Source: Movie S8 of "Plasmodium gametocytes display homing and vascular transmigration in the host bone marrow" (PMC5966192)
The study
The authors use intravital microscopy of anaesthetised mice infected with the rodent malaria parasite Plasmodium berghei to study where gametocytes, the blood stages that are transmitted to mosquitoes, are located in host tissues and how they behave there.

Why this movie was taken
It is one of a set recording purified gametocytes in the tissue of a UBC-GFP mouse, which expresses GFP (green) in all its tissues; the vessel wall can be seen where GFP accumulates. Red is taken to be mCherry in the parasite cytosol, the reporter used for the study's intravital imaging; each gametocyte lies inside a red blood cell. Printed labels: S, sinusoids; P, parenchyma; IV, vasculature (intravascular space). White arrowheads are the authors' marks on selected parasites. The organ is not stated; the related text concerns bone marrow and spleen. Single panel; printed clock 0.0 to 39.8 s over 200 frames, about 0.2 s apart. Scale bar 20 µm.

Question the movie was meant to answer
How do individual gametocytes behave over time in the sinusoids, parenchyma and vasculature?

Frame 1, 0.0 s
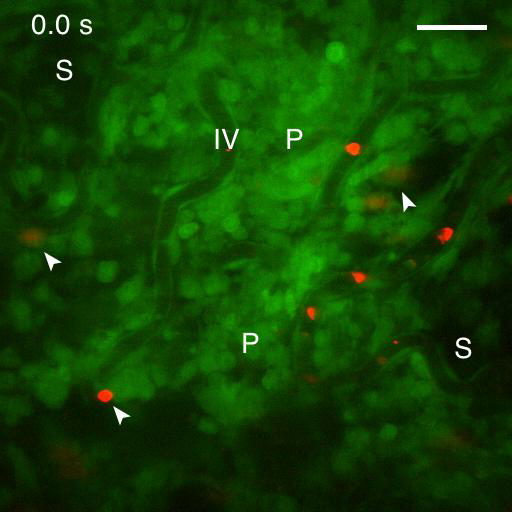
This is host tissue, probably blood-forming marrow or spleen, where blood passes from narrow vessels into wide, thin-walled sinusoids beside densely packed parenchyma. Nearly every host cell makes GFP, so the round parenchymal cells and the thin vessel linings stand out, while lumens stay dark because plasma and circulating red cells contribute little signal. mCherry reports the gametocyte cytosol; the red cell around each parasite is unseen. In other work, maturing human-malaria gametocytes lie mostly outside the vessels of the marrow [PMC3472181] until they are ready to circulate and be taken up by a mosquito. Retention could depend on adhesion, on slow flow or on leaving the vessel, and the parasite's own movement or the deformability of its red cell could affect release. Filming at about five frames per second should separate carriage by blood, lodging in place and active shape change.

At the start, compact gametocytes about 3 to 4.5 µm across occupy several compartments. Three lie roughly in line along a dark, wall-bounded channel, another lies in a narrower vessel, and a marked one rests where parenchyma meets a dark, sinusoid-like space. Some are tapered rather than round, perhaps deformed. The other two marked parasites are faint and blurred, probably because they lie out of focus. One frame cannot show which are held and which are moving.

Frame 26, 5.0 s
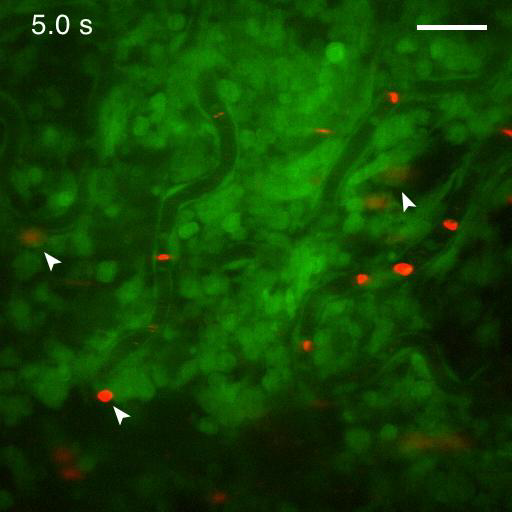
Two populations of gametocytes now separate: some circulate with the blood, others are held. Inside the vessels, the parasites are almost entirely replaced from one frame to the next. The right-hand channel carries a string of them at about 2.4 s, is almost empty by 4.2 s, then fills again, while others pass through the winding vessel nearly as wide as themselves. Two overlapping parasites near the sharply focused marked one at 4.0 s are gone at 4.2 s, when a close pair appears at the far upper bend. If these are the same cells, blood carried them about 90 µm in 0.2 s, or roughly 450 µm/s, far too fast for crawling. The flattened streaks are then fast parasites distorted by line scanning, so the tapered shapes noted earlier need not mean deformed cells.

The three marked gametocytes, and a blurred neighbour beside one of them, stay put while the surrounding tissue is equally steady. The sharply focused one also keeps its compact outline. They are therefore outside the fast stream, perhaps in parenchyma, stuck to a wall or in stagnant sinusoid blood. Five seconds is too short to exclude slow movement of their own.

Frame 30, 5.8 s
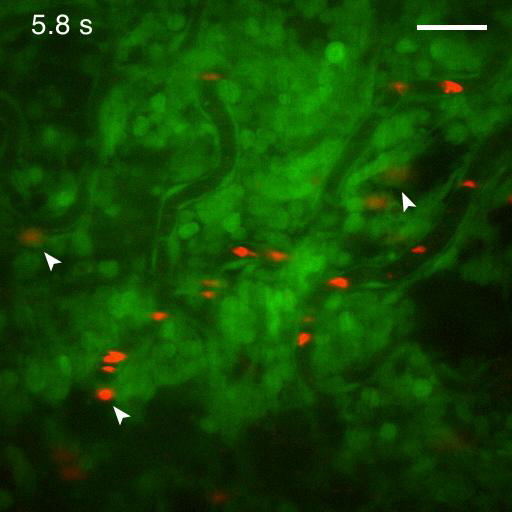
Circulating gametocytes keep streaming through the lumens while the held ones stay put. In the winding vessel, a parasite appears at the same spot below the bend from 5.0 to 5.4 s and is gone by 5.6 s. A snag there is unlikely. Each signal is flattened to about 1.4 µm, as in fast-moving parasites, whereas the sharply focused held one stays 3.4 µm tall, and other parasites keep changing on both sides of it although the vessel admits them only in single file. Successive parasites caught by chance at one spot explain this better. Near the centre, another lies in almost the same place from 5.4 to 5.8 s, where brief slowing and replacement both remain possible.

By 5.8 s, a cluster of gametocytes lies near the lower end of the winding vessel, 8 to 11 µm from the sharply focused marked one, which hardly shifts. Nearby traffic makes general stasis a weaker explanation and favours local retention, by adhesion or by lying outside the stream. The two blurred marked parasites also remain in place.

The lower tissue no longer matches earlier frames at 5.8 s, probably a breathing-related focus shift, so some newly seen parasites may lie at another depth.

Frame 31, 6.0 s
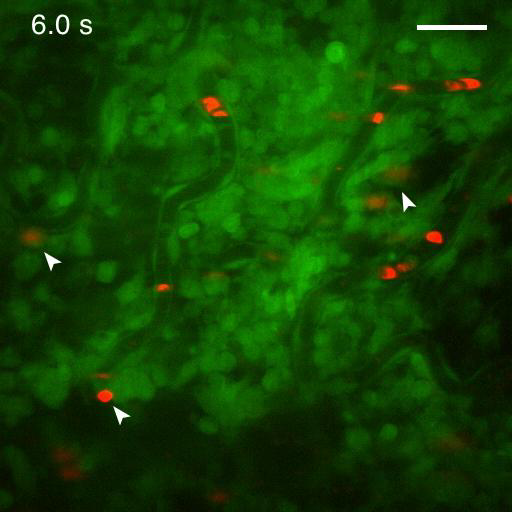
Blood clears the gametocytes that had gathered at the lower end of the winding vessel and probably carries them up it, while the sharply focused marked one beside them stays. Within 0.2 s that cluster, one large signal with a smaller one just behind, is reduced to one thin streak, and a large signal and a smaller one now fill most of the lumen at the upper bend. Size and spacing match, so these are probably the same cells moved about 89 µm, or some 440 µm/s. Blood would then enter this vessel near the marked parasite and run toward the upper bends. The marked parasite remains sharp and shifts by well under a micrometre, which strengthens the case for local retention without distinguishing adhesion from a sheltered position.

The right-hand channel has also exchanged its parasites. The central one that seemed held until 5.8 s is gone, so any snag there was brief. The two blurred marked gametocytes keep their places, as do unmarked ones in the dark lower region, so the held population is larger than the arrowheads suggest.

Vessel walls and round cells in the lower tissue are sharp again, which supports a transient, probably breathing-related shift rather than tissue remodelling.

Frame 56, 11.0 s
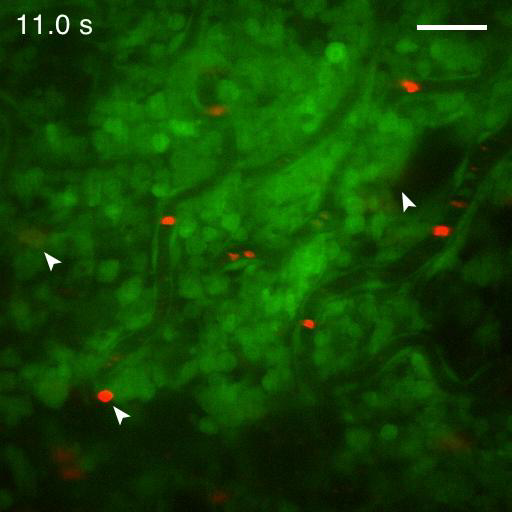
Blood delivers circulating gametocytes in bursts while the held ones stay where they are. In the winding capillary-like vessel, a few parasites give way at 9.4 s to a string of about eight signals in single file, then two remain at 10.2 s. Uneven sharing of cells at upstream branches probably produces such bursts, though some thin streaks may not be separate parasites. Near the right-hand vessel wall, a bright gametocyte seen at 7.6 s is missing at 8.4 s, and another occupies nearly the same spot at 11.0 s, so repeated occupancy there reflects traffic, not retention.

The sharply focused marked gametocyte has now held its place and compact shape for 11 s, without visible crawling. The two blurred marked ones and their neighbour persist through 10.2 s, then fade together at 11.0 s as the surrounding upper tissue changes focal plane, exposing a branch joining the winding vessel. Their fading therefore does not show departure.

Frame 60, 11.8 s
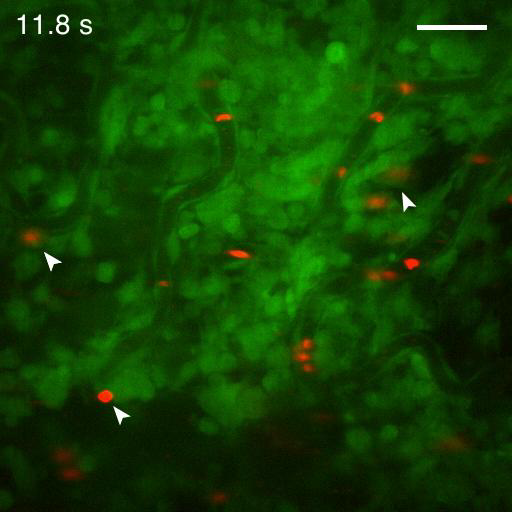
Retained gametocytes keep their positions while blood sends another burst past them. The two blurred marked ones and the neighbour of one return by 11.2 s in the places where they faded. They dim again around 11.6 s and brighten by 11.8 s as the tissue around them shifts focus, confirming that the 11.0 s loss was not departure. The sharply focused marked gametocyte remains compact and in place throughout.

The lumens turn over much faster. In the right-hand channel, four or five crowded gametocytes at 11.2 s have left that segment by 11.4 s, and others fill it at 11.6 s. Clearing in 0.2 s fits carriage at tens of micrometres per second or more, probably too fast for crawling. The winding vessel holds a string at 11.6 s, then nearly empties. A gametocyte at 11.6 s in the branch exposed earlier suggests that it too carries blood. By 11.8 s, three gametocytes cluster in the lower central vessel; whether they are slowing or just passing together is unclear.

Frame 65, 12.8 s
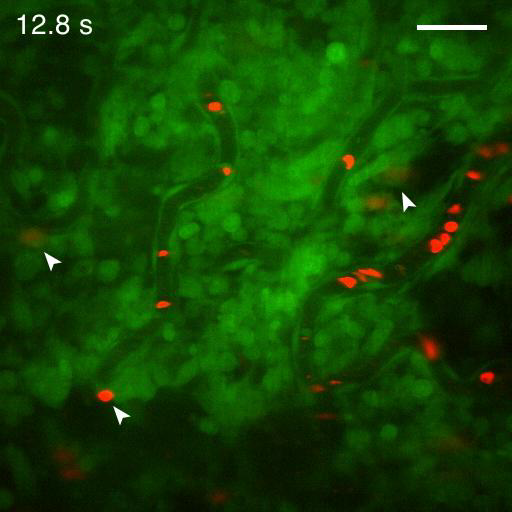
The blood carries gametocytes in groups through what now looks like one continuous vessel. The right-hand channel curves into the lower central limb, whose lining can be followed at 12.8 s around the bend and back beneath the parenchyma. The direction can be read from whole groups. Four parasites spaced along the limb at 12.4 s match four at the start of the channel at 12.6 s, in the same order, each about 50 to 55 µm farther on, or some 260 µm/s. Blood therefore runs up the limb, around the bend and out along the channel. The four in similar places in the limb at 12.6 s are a second group, which has in turn reached the channel as a crowded file by 12.8 s, so they neither slowed nor lodged. The earlier three-parasite cluster had likewise left the limb by 12.0 s, when the channel held a file.

The winding vessel also refills, and one or two blurred parasites appear about 6 µm from the sharply focused marked gametocyte, which does not move. Its retention is therefore local, by adhesion or a sheltered niche. The other marked parasites stay put, the left one dimming as focus shifts. No held gametocyte visibly joins the stream.

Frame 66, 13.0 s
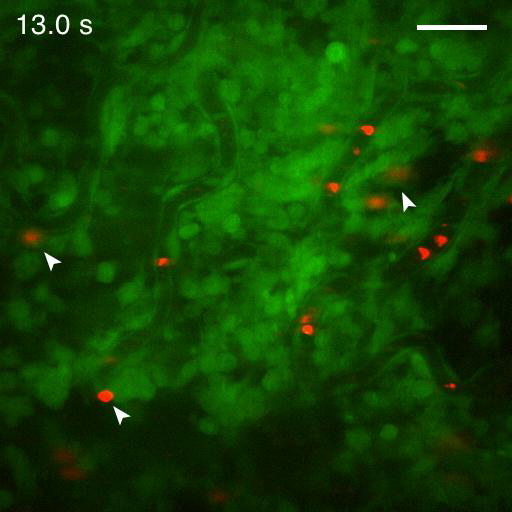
Blood empties much of the curved vessel within 0.2 s while the retained gametocytes stay put. At 12.8 s about seven parasites crowded the channel and its start at the bend. By 13.0 s two remain in the channel, and two others sit in the limb below the bend. With blood running up the limb and out along the channel at some 250 to 300 µm/s, most of the crowd would have been swept to the edge of the field or beyond. The pair in the limb is then the next arrival from below, not the same cells turned back. Such carriage is far too fast for crawling. The bend's lining has also blurred, so a focus shift may hide some parasites.

The winding vessel drops from four parasites to one, plus a faint signal near its lower end, while the narrower central vessel gains parasites. Traffic therefore varies separately between branches.

The sharply focused marked gametocyte is unchanged. The left marked one and the neighbour of the right marked one brighten without moving, as expected from refocusing, so their earlier dimming was not departure.

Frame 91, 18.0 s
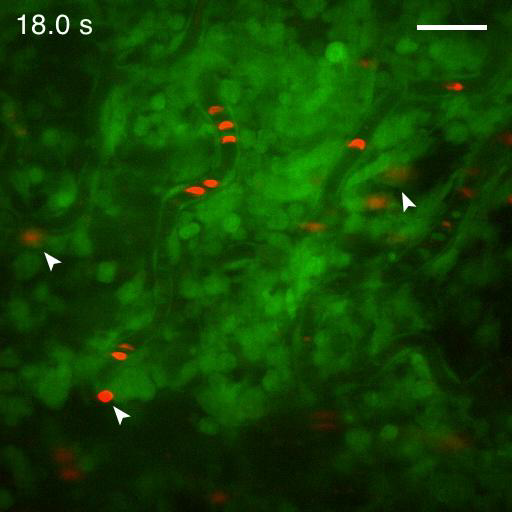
Blood keeps delivering gametocytes in bursts, and a slower GFP-positive host cell passes a held parasite. At 16.4 s a chain of parasites rounds the bend into the right-hand channel with a pair ahead of it; by 17.2 s only faint traces remain there. An elongated GFP cell appears beside the left marked gametocyte at 17.2 s, lies about 7 µm from it at 17.4 s and has followed a curved path to the field edge by 17.6 s, at roughly 60 to 70 µm/s. A little mCherry signal travels with it. It is probably a circulating leukocyte in a slower, sinusoid-like vessel, perhaps beside or overlying a parasite. The marked gametocyte does not go with it.

The winding vessel nearly empties at 17.2 s. At 18.0 s it holds five gametocytes in its upper bends and two near its lower end. Several are dome-shaped across the lumen, with the convex side facing the upper bends, the leading side if blood enters near the marked parasite. Red cells bend like this in other narrow capillaries, though scan distortion could contribute.

In the upper branch, a spot occupied at 15.6, 17.2 and 18.0 s is empty at 16.6 and 17.4 s, so replacement explains it.

All three marked gametocytes hold position, the sharp one staying compact, so retention now spans 18 s.

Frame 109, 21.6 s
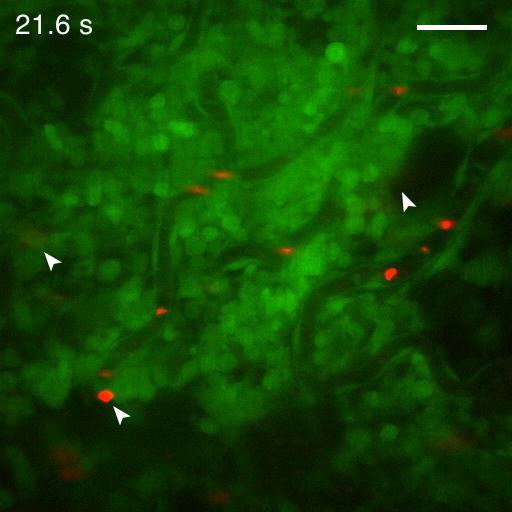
Blood delivers another burst while the held gametocytes stay outside it, and the branching of the vessels becomes clearer. At the start of the right-hand channel, a close pair at 18.6 s is followed by a file of about five at 19.2 s and smaller groups afterwards. Small GFP-positive bodies, possibly platelets, travel there too. A separate curving vessel below carries large, elongated signals from 18.6 to 20.0 s, empties at 20.2 to 20.4 s, then carries more at 20.8 and 21.4 s. Signals on its descending side are drawn out, as expected for cells travelling with the scan, whereas those in the limb below the bend look flattened, as expected for cells moving against it. Blood therefore probably leaves the foot of the bend by two routes. Cell bending, tumbling and overlap could add to these shapes. The upper-branch spot is clear by 18.6 s.

At 21.0 s and again at 21.6 s a focus shift reveals the side branch joining the winding vessel, and the left and right marked gametocytes and the right one's neighbour dim. All three were back at full strength in place at 21.2 s, so this is defocus, not release. The sharp marked one remains compact and in place, with another parasite about 6 µm away at 21.6 s.

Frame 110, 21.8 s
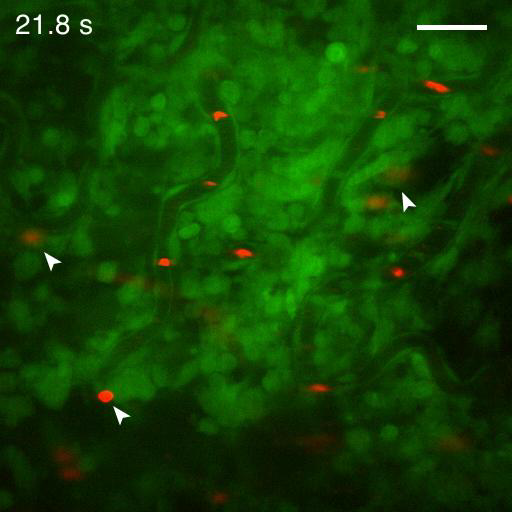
The held gametocytes prove not to have been released: as the tissue returns to its earlier focal plane, the left marked one, the right marked one and its neighbour all reappear where they had faded. They remain blurred, so they still probably lie outside the best focus. The dark, probably sinusoidal space beside the right one shrinks at the same moment, so that parasite sits above or below it, and its compartment stays unresolved.

The refocused winding vessel now shows both linings, about 5 µm apart, with three gametocytes well separated along it. The uppermost is cap-shaped across most of the lumen, consistent with a red cell squeezed by the wall, though scan distortion remains possible.

The parasite about 6 µm from the sharp marked one vanishes within 0.2 s while the tissue there stays in focus, so blood probably carried it off. The cap-shaped one at the upper bend lies about where flow of some 400 µm/s up this vessel would have delivered it. The marked one does not move, extending its local retention to nearly 22 s.

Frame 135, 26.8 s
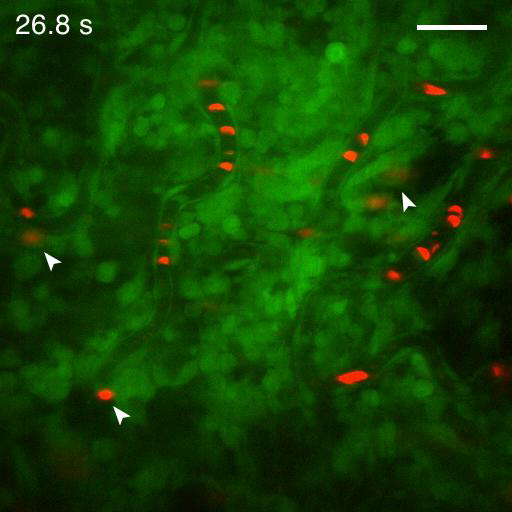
Blood carries traffic away from beside a retained gametocyte without dislodging it. At 25.2 s the winding vessel holds parasites along both limbs, the rearmost about 7 µm from the sharply focused marked one. The lower limb has cleared by 25.4 s, while the marked parasite remains, compact and in place. Both were in focus, so they probably lay at similar depths. If blood runs up this vessel, as whole clusters have suggested, the marked parasite sits at or just beside its upstream end as seen here, where it borders the dark, sinusoid-like space. Adhesion or a slow-flow pocket seems likelier than deep parenchyma, though a thin wall between them remains possible.

Elsewhere the curved vessel refills repeatedly; three parasites clustered in the limb below the bend at 24.4 s match a merged group about 50 µm farther on in the channel at 24.6 s, again showing bend-to-channel flow near 250 µm/s. A sharp gametocyte appears at 26.8 s about 7 µm from the blurred left marked one, suggesting a neighbouring vessel at another depth. All marked parasites persist to nearly 27 s. Unmarked ones in the lower tissue fade at 22.0 s, return, and fade again at 26.8 s as focus shifts, so release is unproven.

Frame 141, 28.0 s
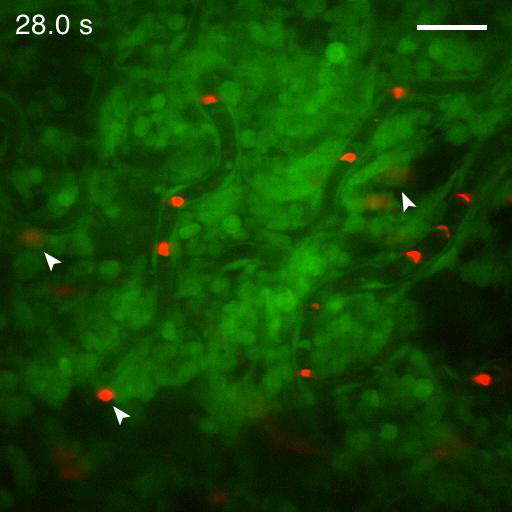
Blood clears its gametocytes from several vessels almost at once, then refills them. At 26.8 s the winding vessel carries six or seven parasites and the right-hand channel about six. By 27.0 s both are nearly bare although linings remain visible, so defocus alone is unlikely. A gap in delivery from a shared upstream vessel is possible, although earlier the branches filled independently.

A cluster has reached the bend at 27.2 s. A pair lies in the limb below the bend at 27.6 s, and a similarly spaced pair lies 50 to 57 µm farther on in the channel at 27.8 s, as expected for blood running up the limb at some 250 to 300 µm/s. Another pair enters the lower curving vessel at 27.8 s; with blood moving away from the foot of the bend in the limb, this vessel is more likely a second branch from there than a continuation of the channel's outflow.

The gametocyte near the left marked one is gone by 27.0 s, consistent with passing traffic. Two come within 9 to 14 µm of the sharp marked parasite at 27.2 s, and by 27.4 s a matching pair is at the upper bend, about 82 µm along the winding vessel. Another passes at 27.8 s, while all three marked ones hold position to 28 s. The unmarked lower ones reappear from 27.0 s, so their fading was not release.

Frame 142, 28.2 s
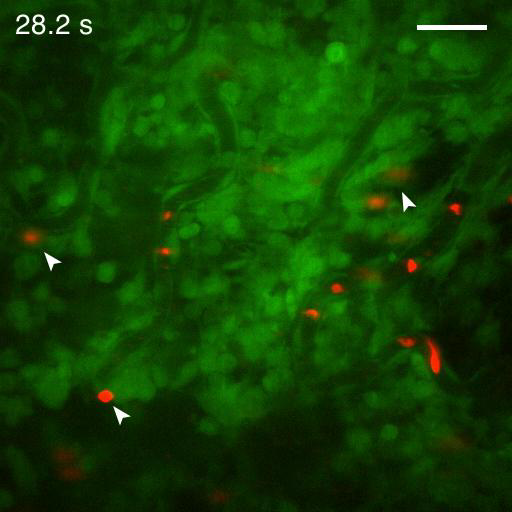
Blood carries gametocytes up through the bend and separately into the lower curving vessel, where one now appears drawn out to about 9 µm long and 3 µm wide, with a smaller signal just upstream. At 28.0 s the only parasite in that vessel was compact and farther along. The long axis follows the vessel, so the host red cell may be stretching or aligning with flow, but a cell travelling with the scan would also look elongated; one frame cannot show real deformation.

Two parasites now occupy the near side of the bend, probably delivered from below along the limb, since blood has been running from the limb toward the channel. One seen in the limb at 28.0 s is a plausible source for a parasite now at the start of the channel, about 50 µm farther on. The upper branch empties while its lumen stays visible, suggesting clearance rather than defocus.

The left marked gametocyte and the right one's neighbour brighten in place as focus shifts and the side branch reappears. The right marked one stays blurred in place, and the sharp marked one remains compact, so retention continues despite this rapid turnover.

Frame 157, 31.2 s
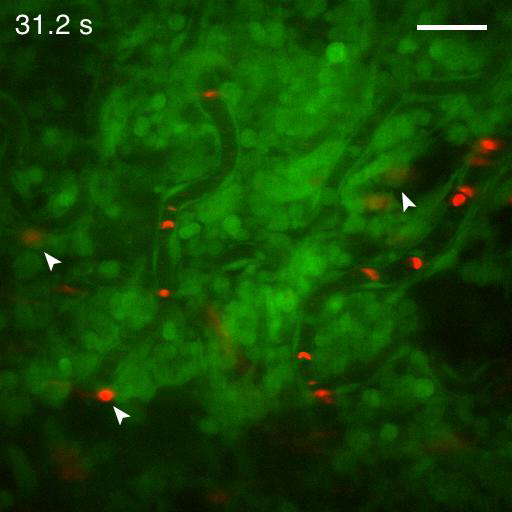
Blood keeps replacing the circulating gametocytes while all three marked ones stay held, now for 31 s. The drawn-out signal in the lower curving vessel is gone by 28.8 s, but other large ones appear in that vessel at 29.6 and 30.8 s. Recurrence there favours distortion by fast flow along the scan over an unusual cell.

About six parasites file around the bend at 29.6 s. The two at the rear match a pair about 47 µm farther on in the channel at 29.8 s, of the same sizes and in the same order, so blood runs from the limb around the bend into the channel at some 240 µm/s. At 31.2 s the lining can be followed from the channel around the bend to the lower vessel, so both may branch from a vessel at the foot of the bend. Crescent-shaped parasites in the limb and winding vessel may reflect bent host red cells. Capillary red cells usually lead with their convex side, and here it faces the channel, in agreement with that direction, although scan distortion could flatten the cells too.

Faint signals lie beside the sharp marked gametocyte, probably passing parasites at another depth. The blurred marked pair dims at 29.6 s with refocusing, then returns in place.

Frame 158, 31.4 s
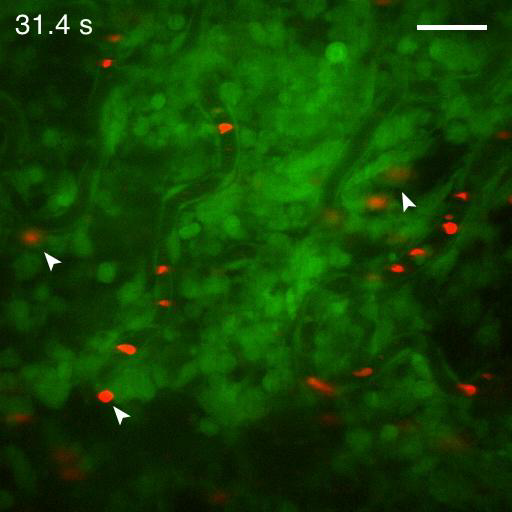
Blood shifts whole groups of gametocytes downstream, allowing their movement to be read. Two parasites at the foot of the limb below the bend at 31.2 s match two at the start of the right-hand channel at 31.4 s, each about 50 µm farther on and in the same order, or some 250 µm/s from limb to channel. This agrees with the crescents in the limb, whose convex sides faced the channel. The lower curving vessel gains parasites at the same time, probably from the same upstream source. In the winding vessel, the pair and the single parasite at 31.2 s have probably all been swept out past the upper bends. Those in its lower limb at 31.4 s are then new arrivals from beyond its lower end, and the one now at the upper bend fits a faint passer seen beside the sharp marked parasite 0.2 s before.

A focus shift also exposes a vessel carrying two gametocytes, with a lining running down toward the left marked one, which therefore may lie beside or within it. That parasite and the right one's neighbour sharpen in place. The sharp marked gametocyte stays compact and held, about 15 µm from the nearest arrival.

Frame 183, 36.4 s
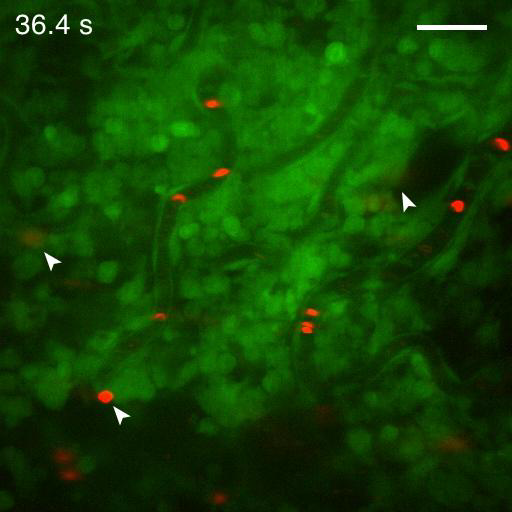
Blood keeps loading the vessels with closely spaced gametocytes, while the held ones resist release for over 36 s. The winding vessel falls to one clear parasite at its upper bend and a faint signal at 33.0 s, carries about eight or nine in single file by 34.8 s, then four at 36.4 s. The rearmost of that file lies about 9 µm from the sharp marked gametocyte. By 35.0 s two have appeared at the upper bend, where flow of some 400 µm/s would have carried the file's last pair, yet the marked one neither moves nor changes outline.

In the limb below the bend, closely stacked signals recur at 34.0, 34.8 and 36.4 s. They may be infected red cells travelling in contact, or two parasites in one red cell; their rapid turnover argues against a lasting blockage.

The vessel leading down toward the left marked gametocyte carries a streak at 32.2 s, so it is probably perfused. At 36.4 s the right marked parasite and its neighbour fade as refocusing reopens the side branch. Two unmarked parasites in the dark, probably sinusoidal region stay sharp enough to see in place about 5 µm apart, supporting retention there too.

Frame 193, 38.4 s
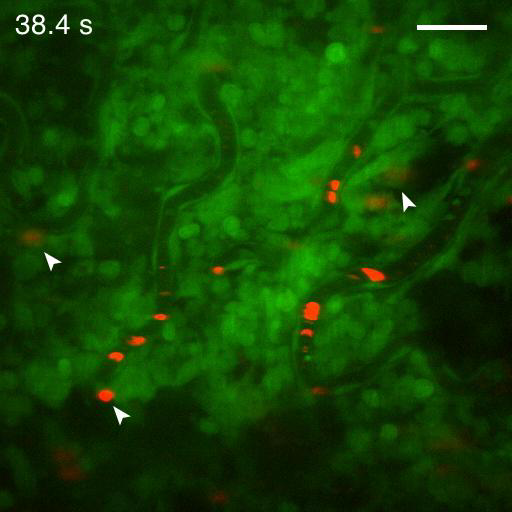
Blood sends a new burst through the branches, and parasites crowd some narrow segments without staying there. In the narrow vessel left of the right marked parasite, one lies near the lower end at 37.8 and 38.0 s, having shifted only about a micrometre, so a pause of about 0.2 s is possible. At 38.2 s that place shows only a blurred parasite slightly lower, and at 38.4 s a touching pair lies there instead, so nothing was lodged throughout. The pair is probably a new arrival rising from a deeper part of the vessel, rather than the pair seen in its upper part at 38.0 s, which has gone.

The winding vessel's file spans both limbs at 38.0 s; by 38.4 s the upper limb is clear and about five signals line the lower limb, the rearmost about 12 µm from the sharp marked gametocyte. If blood runs from there toward the upper bends, these are fresh arrivals, and the marked parasite lies beside the vessel's upstream end, yet it stays compact and still. The right marked parasite and its neighbour return in place after 36.4 s, so again their fading was not release.

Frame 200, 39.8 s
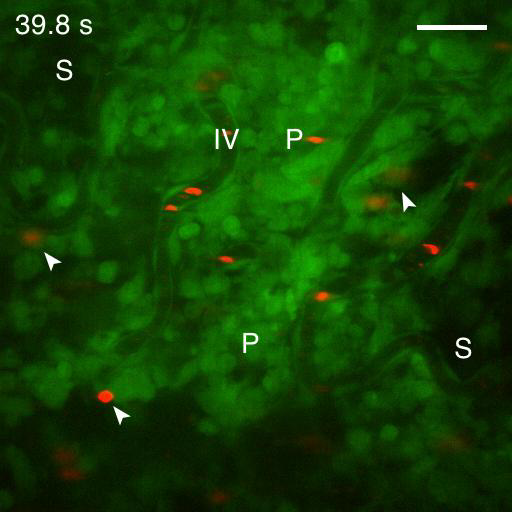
Blood keeps sweeping circulating gametocytes along to the movie's end, while all three marked ones are still held at 39.8 s. The close pair near the right marked parasite, and the large stack in the limb below the bend, have both cleared by 38.6 s, so neither was a lasting blockage. In the winding vessel, labelled intravascular, a pair near the lower end at 39.2 s is followed by a similar pair at the upper bend at 39.4 s, and a single parasite near the lower end at 39.4 s by one at the upper bend at 39.6 s. Each step is about 80 to 85 µm, or some 400 µm/s, so blood runs from beside the sharp marked gametocyte toward the upper bends.

Those passers came within about 11 µm of the sharp marked gametocyte, yet it stays compact and shows no crawling. The labels confirm the dark spaces as sinusoids, but leave its compartment open; wall adhesion or a sheltered niche remains likeliest. The gametocyte beside the upper parenchyma label is not held: it was absent there at 39.6 s, and it lies along the side branch that focus shifts have revealed, so it is probably in transit through that vessel.

